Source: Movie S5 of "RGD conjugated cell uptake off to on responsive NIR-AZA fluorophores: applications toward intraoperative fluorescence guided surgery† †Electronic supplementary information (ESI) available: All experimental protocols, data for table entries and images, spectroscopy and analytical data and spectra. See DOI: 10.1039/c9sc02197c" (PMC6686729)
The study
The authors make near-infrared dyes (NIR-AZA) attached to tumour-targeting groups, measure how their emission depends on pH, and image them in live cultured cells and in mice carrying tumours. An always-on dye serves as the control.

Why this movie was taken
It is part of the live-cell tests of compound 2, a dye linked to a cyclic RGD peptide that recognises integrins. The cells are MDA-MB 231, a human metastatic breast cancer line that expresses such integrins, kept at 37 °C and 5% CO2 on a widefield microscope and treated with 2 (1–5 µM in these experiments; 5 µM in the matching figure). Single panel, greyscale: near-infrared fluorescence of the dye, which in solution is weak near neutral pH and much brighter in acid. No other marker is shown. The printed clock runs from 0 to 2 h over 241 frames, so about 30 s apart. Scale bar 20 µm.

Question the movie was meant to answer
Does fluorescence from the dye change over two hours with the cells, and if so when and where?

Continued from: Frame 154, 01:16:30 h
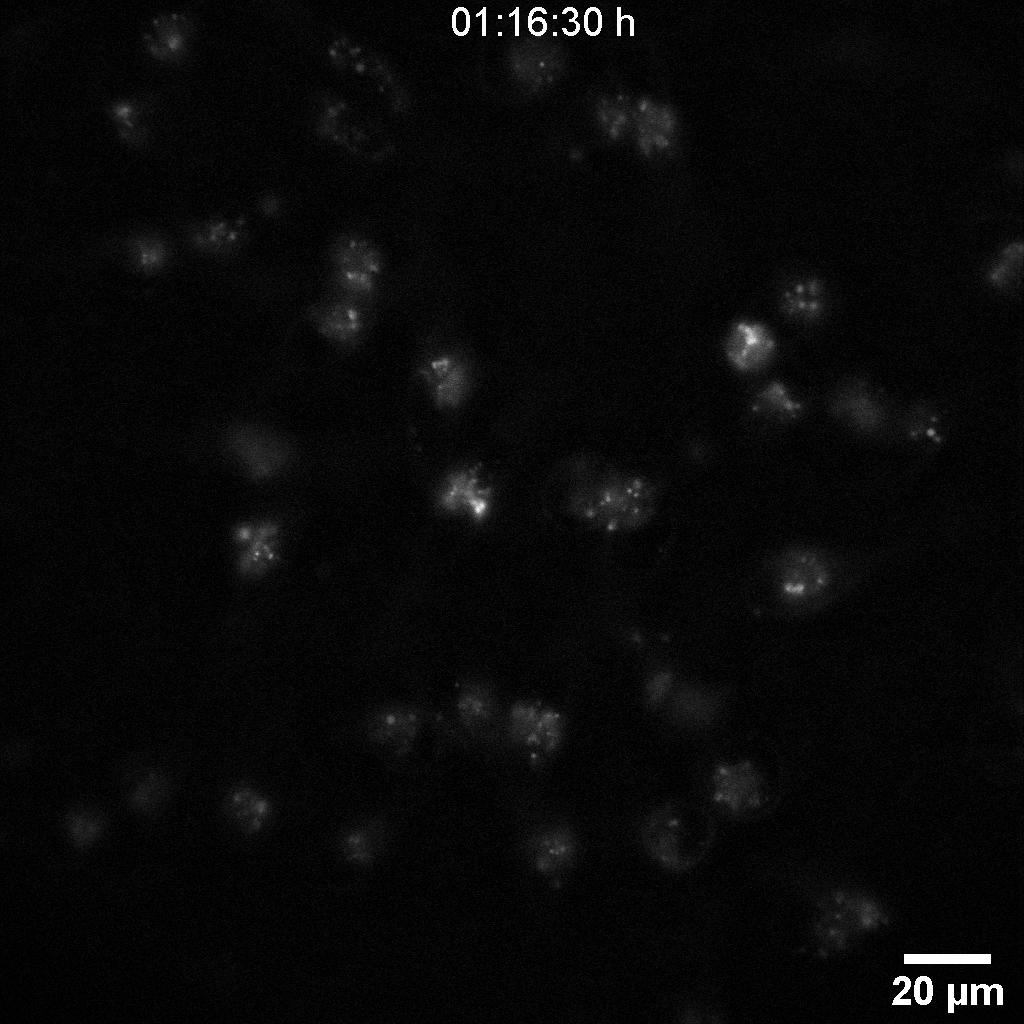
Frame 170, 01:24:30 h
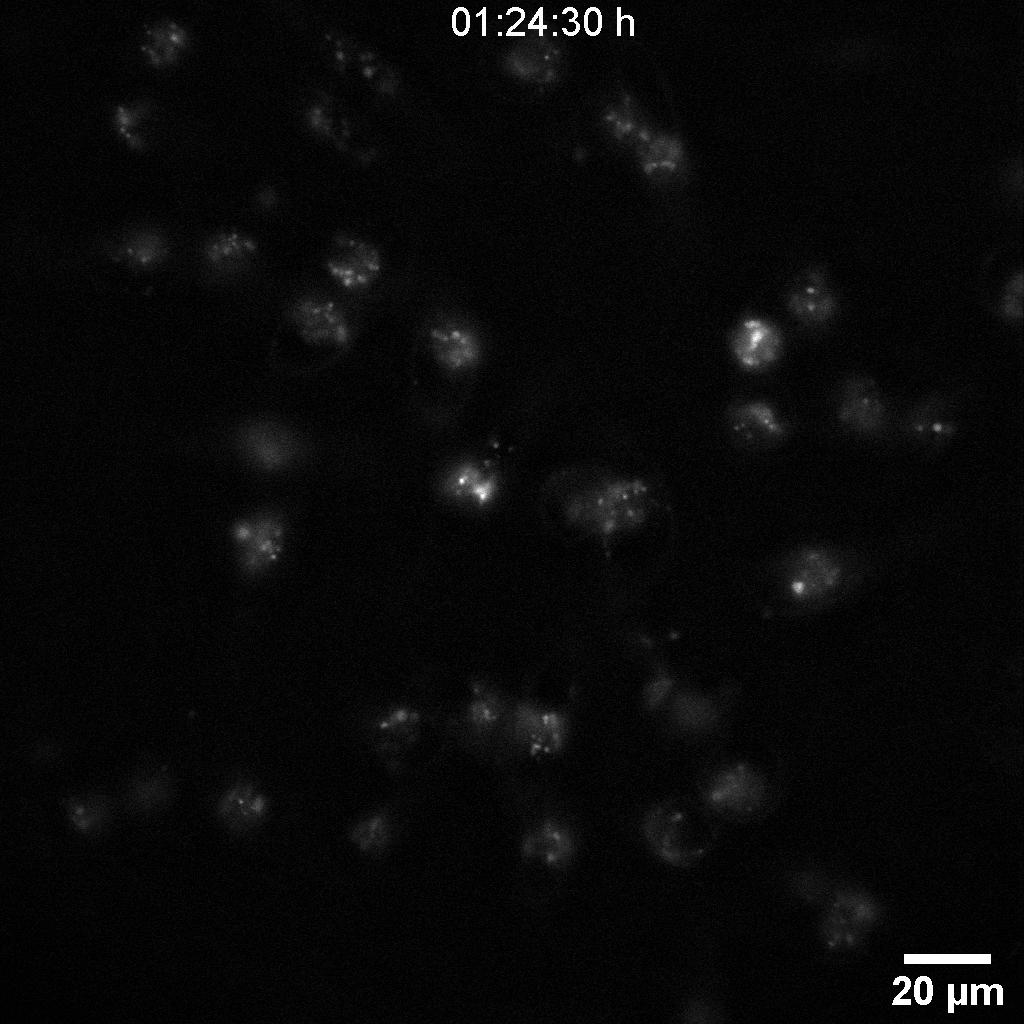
The cells keep gaining signal at about the same pace, roughly 9% over eight minutes, so delivery to acidic compartments still outruns loss while transport and migration rearrange what is loaded. The brighter cell of the central pair again has small vesicles up to about 10 µm beyond its cluster. They are few or absent mid-interval, then number two or three by the end. This suggests repeated kinesin-driven excursions into a thin protrusion, though focus could hide some.

In the cell lower right of the broad patch, the short bar becomes a single compact bright body. That strengthens the case for late endosomes or lysosomes docking or fusing, although a bar turned end-on would look similar.

The upper cell of the pair gradually carries its cluster about 7 µm away from its partner. Of the two stacked cells to its upper left, the lower one draws away sideways, with a faint curved edge below it, probably its spread margin. The compact cell barely moves and keeps its bright bodies, so it retains the probe it has loaded.

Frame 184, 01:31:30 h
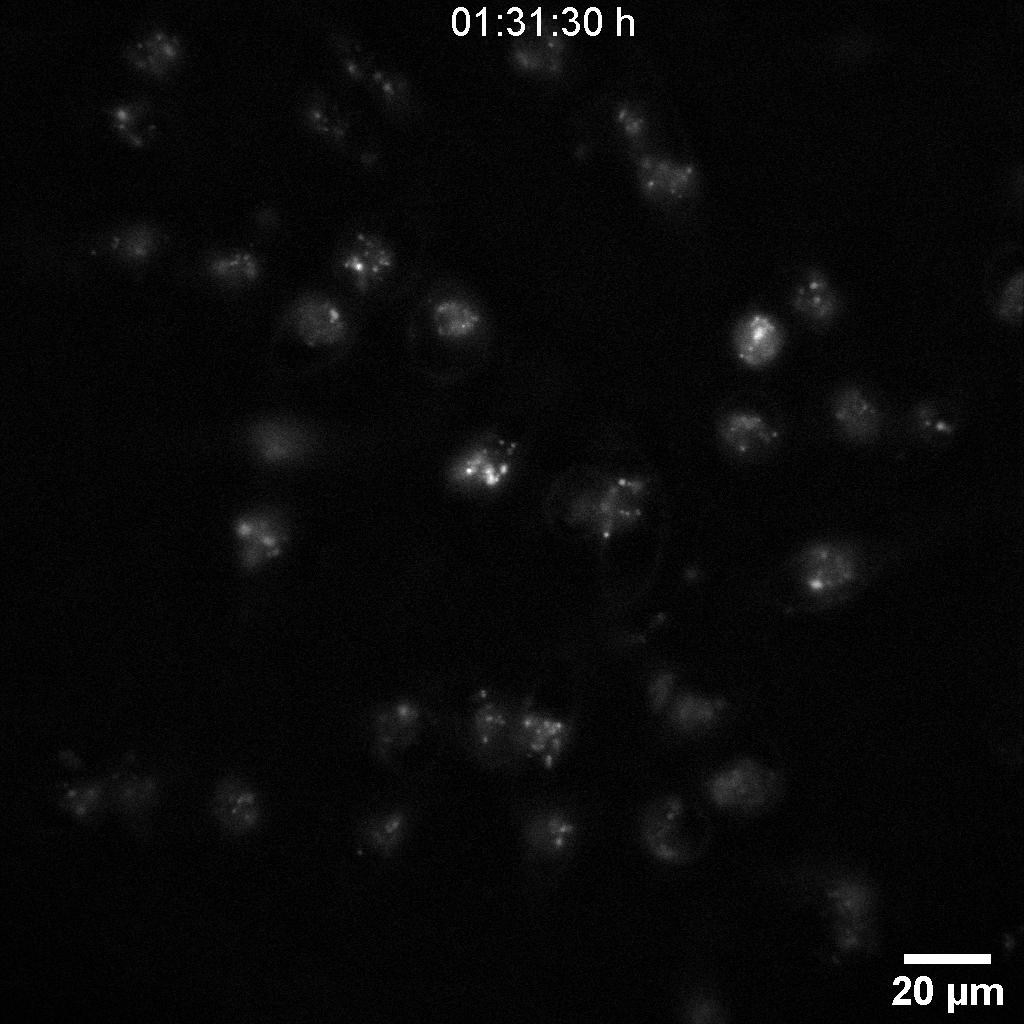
The cells keep loading probe slowly, with total signal up about 7%, as they carry their acidic compartments along with their bodies. In the brighter cell of the central pair, the main cluster advances about 3 µm toward the small outlying vesicles, which stay nearly in place, so the gap between them shrinks. That suggests the cell body is following its protrusion, rather than the vesicles being drawn back as before. From about 88 minutes its hazy mass also resolves into separate bodies, through compartments moving apart or sharper focus.

The cell above it carries its cluster about 7 µm away, inside a faint curved outline that is probably its spread margin, while its streak of vesicles rearranges into a rounder group. The lower of the two stacked cells continues to withdraw, by about 5 µm.

The compact body in the cell lower right of the broad patch travels with its cell and stays single, consistent with lasting docking or fusion. In the compact cell, whose total signal holds level, bright bodies become less distinct; rearrangement or focus could explain this.

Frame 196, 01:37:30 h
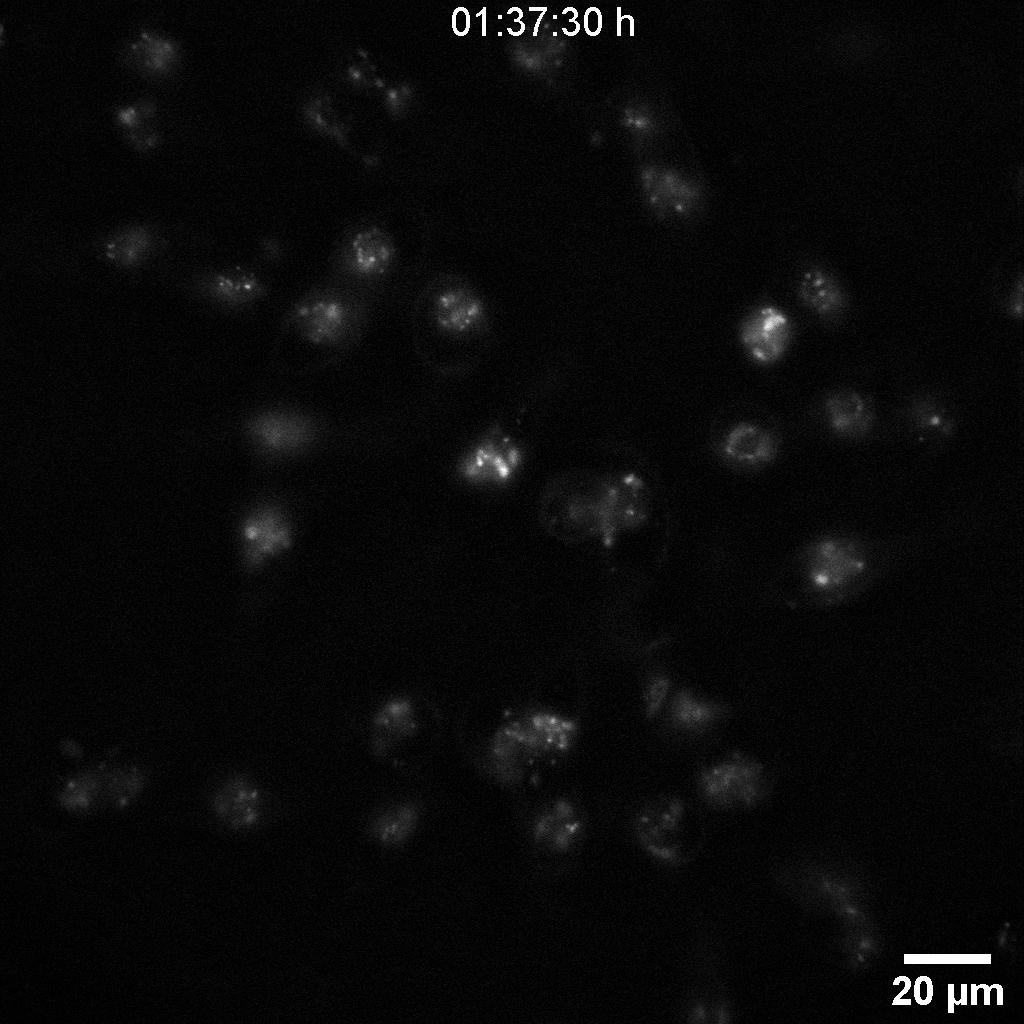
The cells keep rearranging probe inside acidic compartments while total signal creeps up by about 5%, so loading is slow but not finished. In the cell just below the compact one, scattered vesicles settle around a darker centre from about 94 minutes and form a distinct ring by the end. Its dark core is only about 5 µm wide, so it may be a vacuole, the centrosome region or the top of a nucleus.

In the lower central pair, the left cell's vesicles shift toward its neighbour until the two clusters look continuous. That suggests contact or overlap; fusion is not shown.

The cell near the lower right edge stretches its vesicles into a curved chain about 20 µm long, probably as its body elongates. A smooth cell above it turns granular, fitting late sorting unless focus changed. The compact cell's bright bodies become distinct again, so their earlier blurring was not lasting loss of probe.

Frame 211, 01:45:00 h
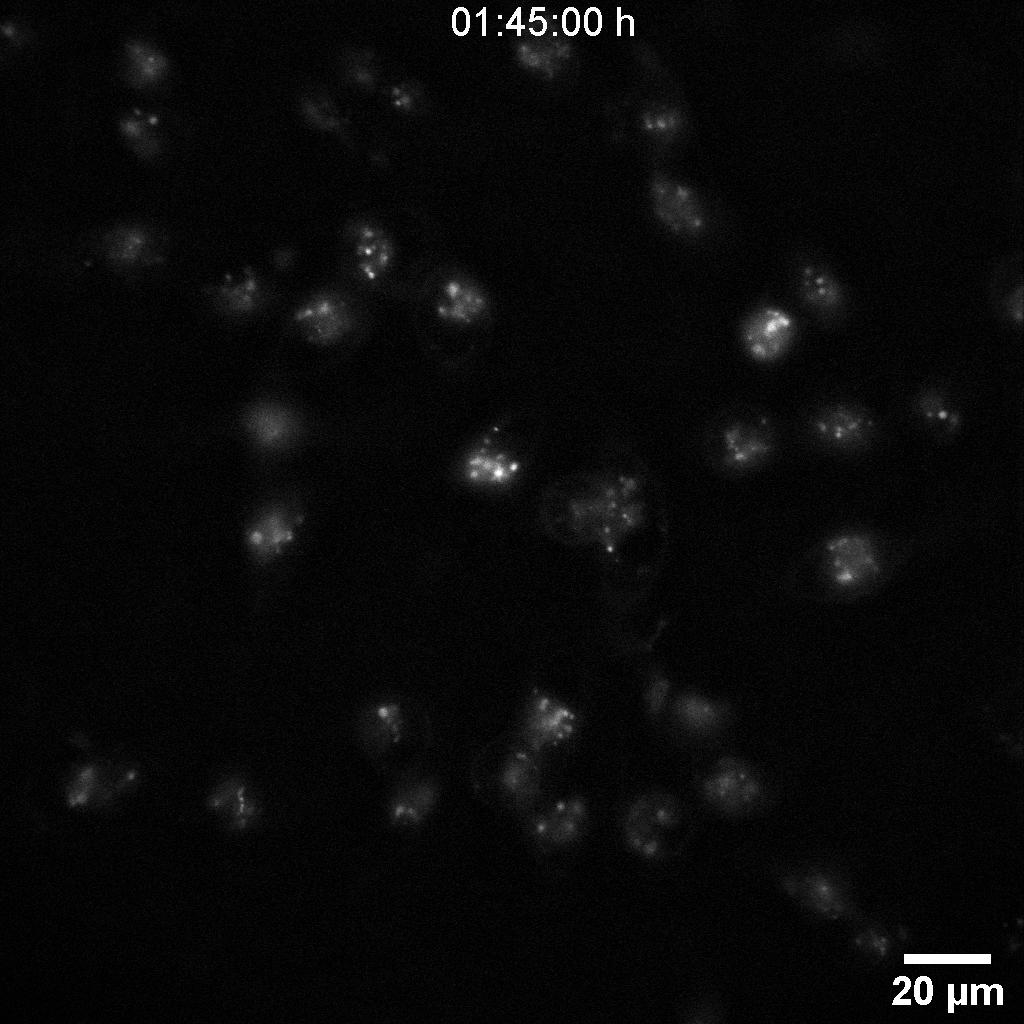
The cells continue to reshape their pool of acidic compartments, and total signal still climbs by about 7%, much of it in cells other than the already saturated-looking compact one. In the cell below the compact one, the vesicle ring breaks up by about 101–102 minutes into an off-centre cluster with a few outlying spots. A stable vacuole now seems less likely. The vesicles may have been temporarily arranged around the centrosome or top of the nucleus, though a focus change remains possible.

In the lower central pair, the joined clusters become distinguishable again by about 102 minutes, though they still touch. The lower one shifts several µm away, inside its own faint outline, which supports temporary contact or overlap rather than fusion. The curved chain near the lower right edge also divides into two groups about 17 µm apart, so my single elongating cell may have been two neighbours.

The brighter cell of the central pair resolves its cluster into distinct bodies and again has a short row of vesicles outside it, consistent with repeated outward transport.

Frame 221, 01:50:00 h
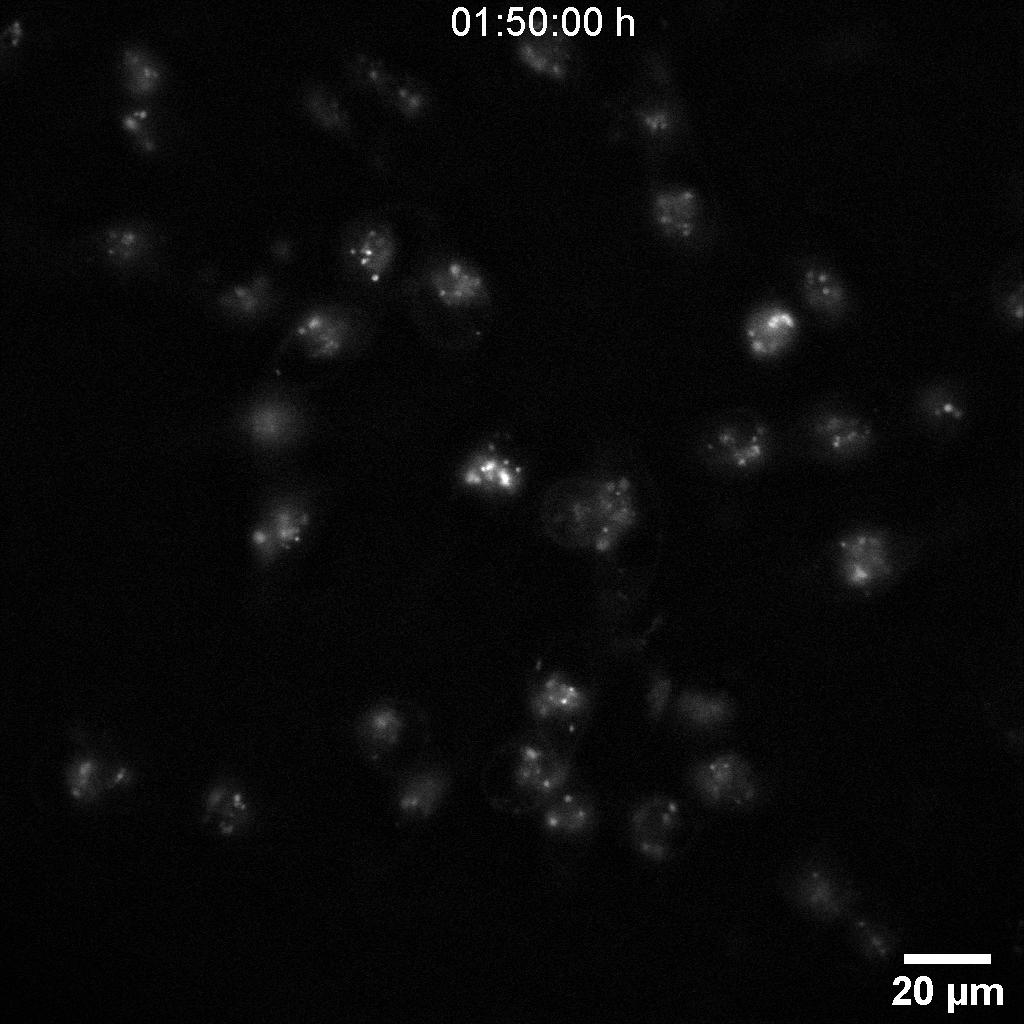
The cells still add to the acidic compartments they are repositioning, with total signal up about 6%. In the lower central pair, the upper cell's vesicle cluster moves about 5 µm away from its partner, steadily at first and then faster, with about half the distance in the last minute or so. By the end, small spots lie ahead of and behind it, perhaps vesicles in leading and trailing extensions. The widening gap further supports temporary contact rather than fusion. The partner's hazy, elongated cluster becomes rounder, with distinct bright bodies, inside the same faint outline; this change suggests rearrangement or a focus shift more than new acidification.

The cell below the compact one, which earlier formed the ring, gradually spreads its cluster into separate vesicles around a darker centre, consistent with outward transport or cell flattening. By contrast, the brighter cell of the central pair shortens its outward row again while its main bodies become more distinct. The compact cell hardly moves and keeps its bright bodies, so retention remains stable.

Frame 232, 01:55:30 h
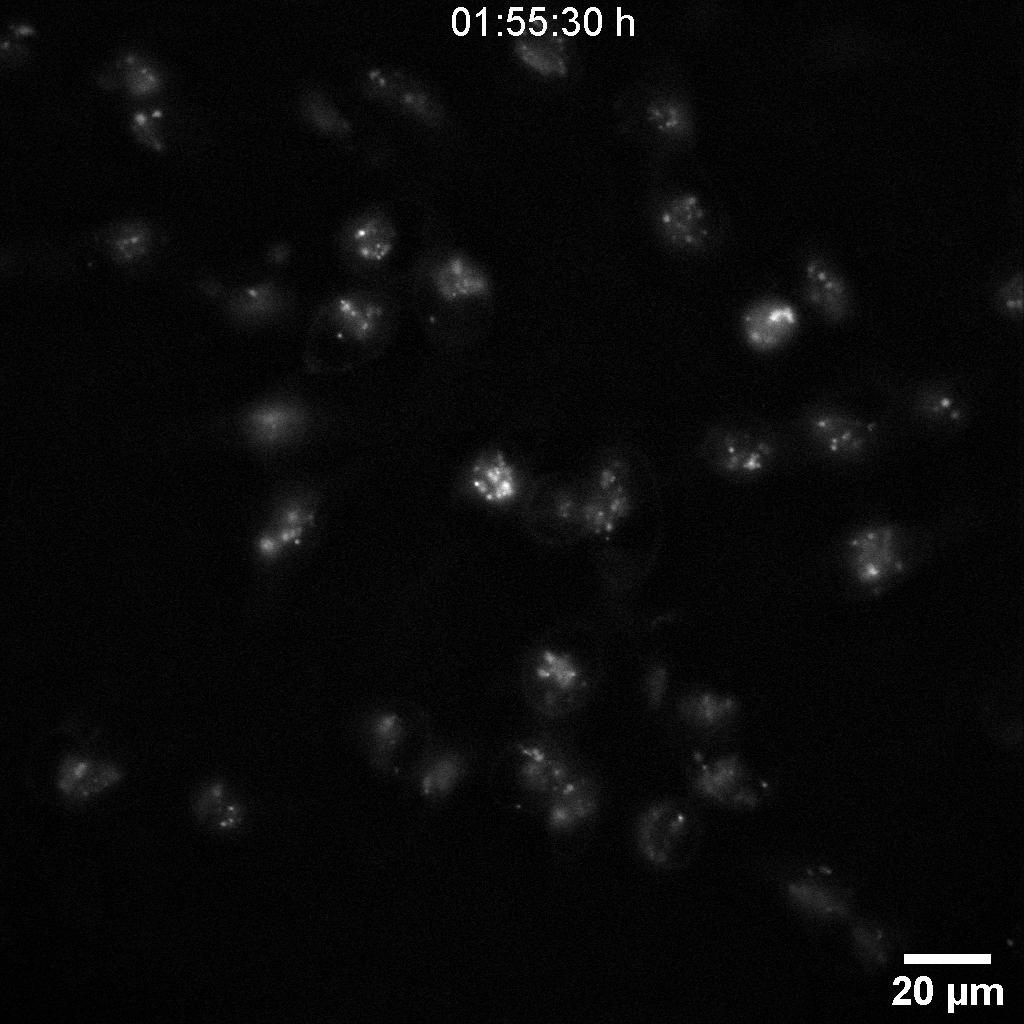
The cells gain little more in these five minutes, about 3% in total, and mainly redistribute the probe they have loaded, so overall loading may at last be levelling off. In the brighter cell of the central pair, an elongated cluster with a few large bright bodies gradually becomes a rounder group of smaller, distinct ones. Compartments that had crowded together are probably spreading apart, or fission is dividing some of them; a focus change could look similar. Its short outward row persists until about 1 h 53 min, then shortens, another brief excursion.

The two overlapping central cells now come apart visibly: a dim vesicle group sits inside its own round outline and separates from the brighter group, which lies within a larger outline.

The lower of the two stacked cells, to the upper left of the central pair, shifts its cluster about 9 µm, more than half of it in the last half-minute, as it resolves into spots within a faint outline. That suggests rapid repositioning with a change of cell shape. The upper cell of the lower central pair keeps moving away, by about 6 µm, while its former partner's vesicles nearly meet those of the cell below, probably through contact or overlap.

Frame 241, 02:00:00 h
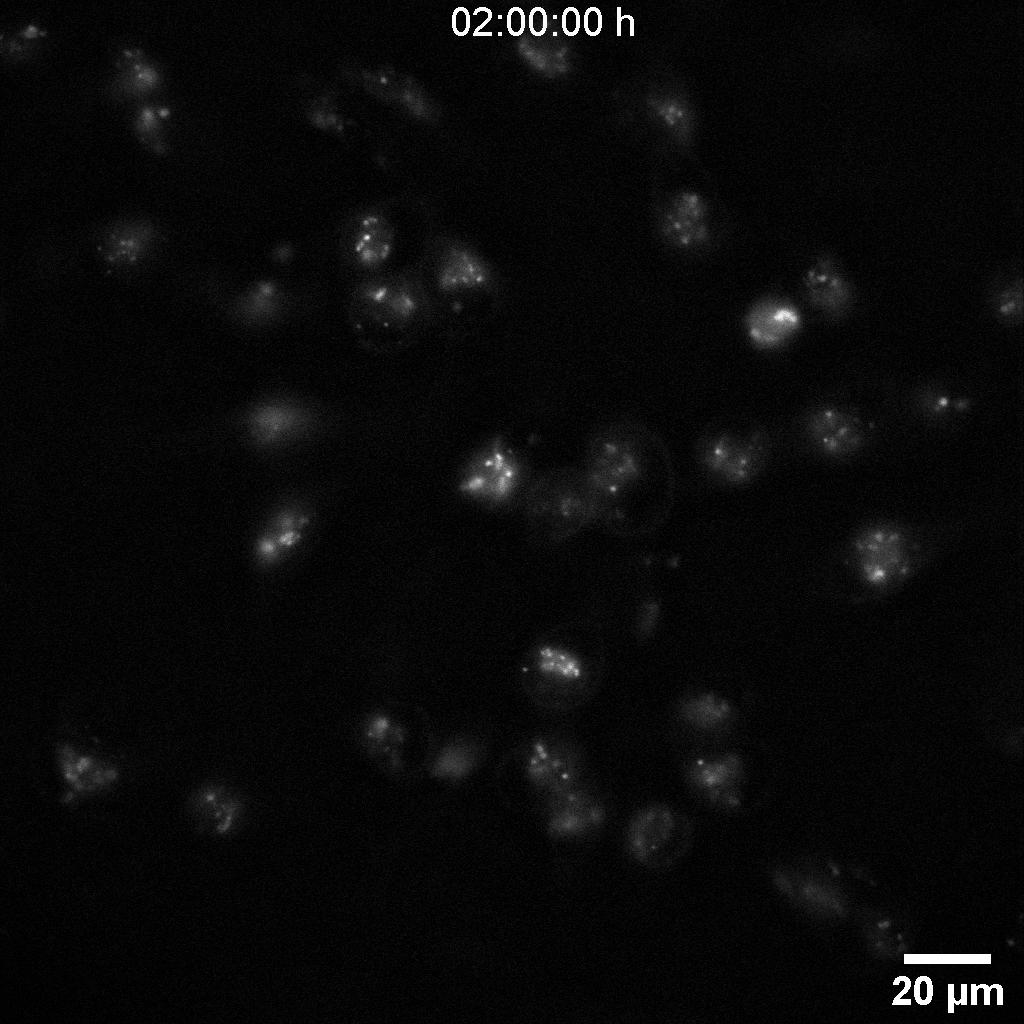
The cells finish the two hours still moving loaded acidic compartments, and total signal is now flat for the first time. The larger of the two overlapping central cells draws in its lower extension and rounds up, carrying its vesicles about 8 µm upward. The original strand, fixed below that cell since the start, moves about 15 µm toward it over the same minutes, so it is probably attached to the retracting margin. The dim neighbour stays behind in a separate outline, which strengthens the two-cell reading. The cell to the upper left similarly withdraws a pointed edge and moves its cluster about 8 µm away from that edge, consistent with rear retraction. In the brighter cell of the central pair, two bodies at the cluster's lower edge become a short bar, then the cluster spreads into a pointed shape in the last minute, suggesting docking followed by outward transport.

Faint outlines persist, so some probe probably remains at or recycles to the surface. Overall, signal moved from surface to vesicles mostly within 15 minutes, but brightness kept rising at a slow, fairly steady pace until about 1 h 50 min. Integrin dependence and lysosomal identity remain untested here without receptor blocking or a lysosome marker.

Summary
Compound 2 should bind integrins through its RGD group and ride with them into endosomes and lysosomes, where acid brightens its dye. At time zero the cells carry faint probe along their outlines, with mostly dark interiors and a few early spots. Detectable spots double within about three minutes. By 15 minutes most cells hold hazy internal clusters and the outlines have faded, and by 30–45 minutes many clusters resolve into brighter bodies, consistent with endosomes maturing, acidifying and perhaps fusing.

Brightening does not stop there. Cell-associated signal rises fast at first, then at a slower, nearly constant pace from about 15 minutes until about 1 h 50 min, and only then flattens. Roughly a quarter to a third of the final gain is present at 15:30 and about half by 35–45 minutes. Several well-followed cells at least double between 15 minutes and two hours, while the compact cell brightens early and changes little after about 45 minutes except for one later step. Meanwhile vesicles gather, spread, line up and make brief outward excursions, and many cells shift position. The medium stays dark, and faint outlines persist around some cells at the end.

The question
Yes, fluorescence changes, and this movie shows when and where clearly, but why only partly. Probe signal passes from faint cell outlines (00:00:00) to internal vesicles, beginning within the first minute and established in most cells by 00:15:30. Brighter, more distinct bodies follow at 00:30:30 and 00:45:30, and the total keeps rising to about 01:50:00, with a plateau only in the last minutes. Loading is uneven: the compact cell and the brighter cell of the central pair stand out.

The pattern fits uptake followed by acid switching-on. It cannot separate lower pH from more probe per vesicle, identify lysosomes or prove integrin entry. Related responsive dyes carrying PEG and no RGD also appeared inside these same cells within 15 minutes and brightened steadily over the next 100 minutes, in lysosomes (PMC7053210), so the time course alone is not evidence for integrins. The always-on dye in the same paper's large-vesicle movie shows bright cell edges and processes as well as vesicles, which supports the idea that a surface pool is largely hidden here. Bafilomycin, a lysosome marker and RGD competition are needed.

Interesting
First, many cells outlined as elongated at the start become shorter and rounder, mostly in the first ten minutes; one central ringed cell goes from about 30 to 17 µm long. Cells in the companion large-vesicle movie of compound 2, in clear focus, contract over a similar time. Micromolar RGD might compete with matrix for integrins and loosen adhesion; phototoxicity or the medium change could also explain it. Confidence in the contraction is moderate, in the cause low. Compare transmitted-light movies with a non-binding RAD version, and with reduced illumination.

Second, vesicles often sit on one side of a cell, and the brighter cell of the central pair repeatedly sends small ones outward. I am fairly confident of the positions, less so of motor-driven transport. Marking microtubules and the nucleus, with faster imaging and nocodazole, would test it.

Third, the compact cell stays among the brightest throughout but stops gaining earlier than its neighbours. It might have more integrin, faster endocytosis, stronger acidification or simply a thicker, rounded body, and so reach balance sooner. The brightness and early levelling are clear; the cause is a guess. Integrin staining, a viability dye and a ratiometric pH probe in the same cells could separate these.

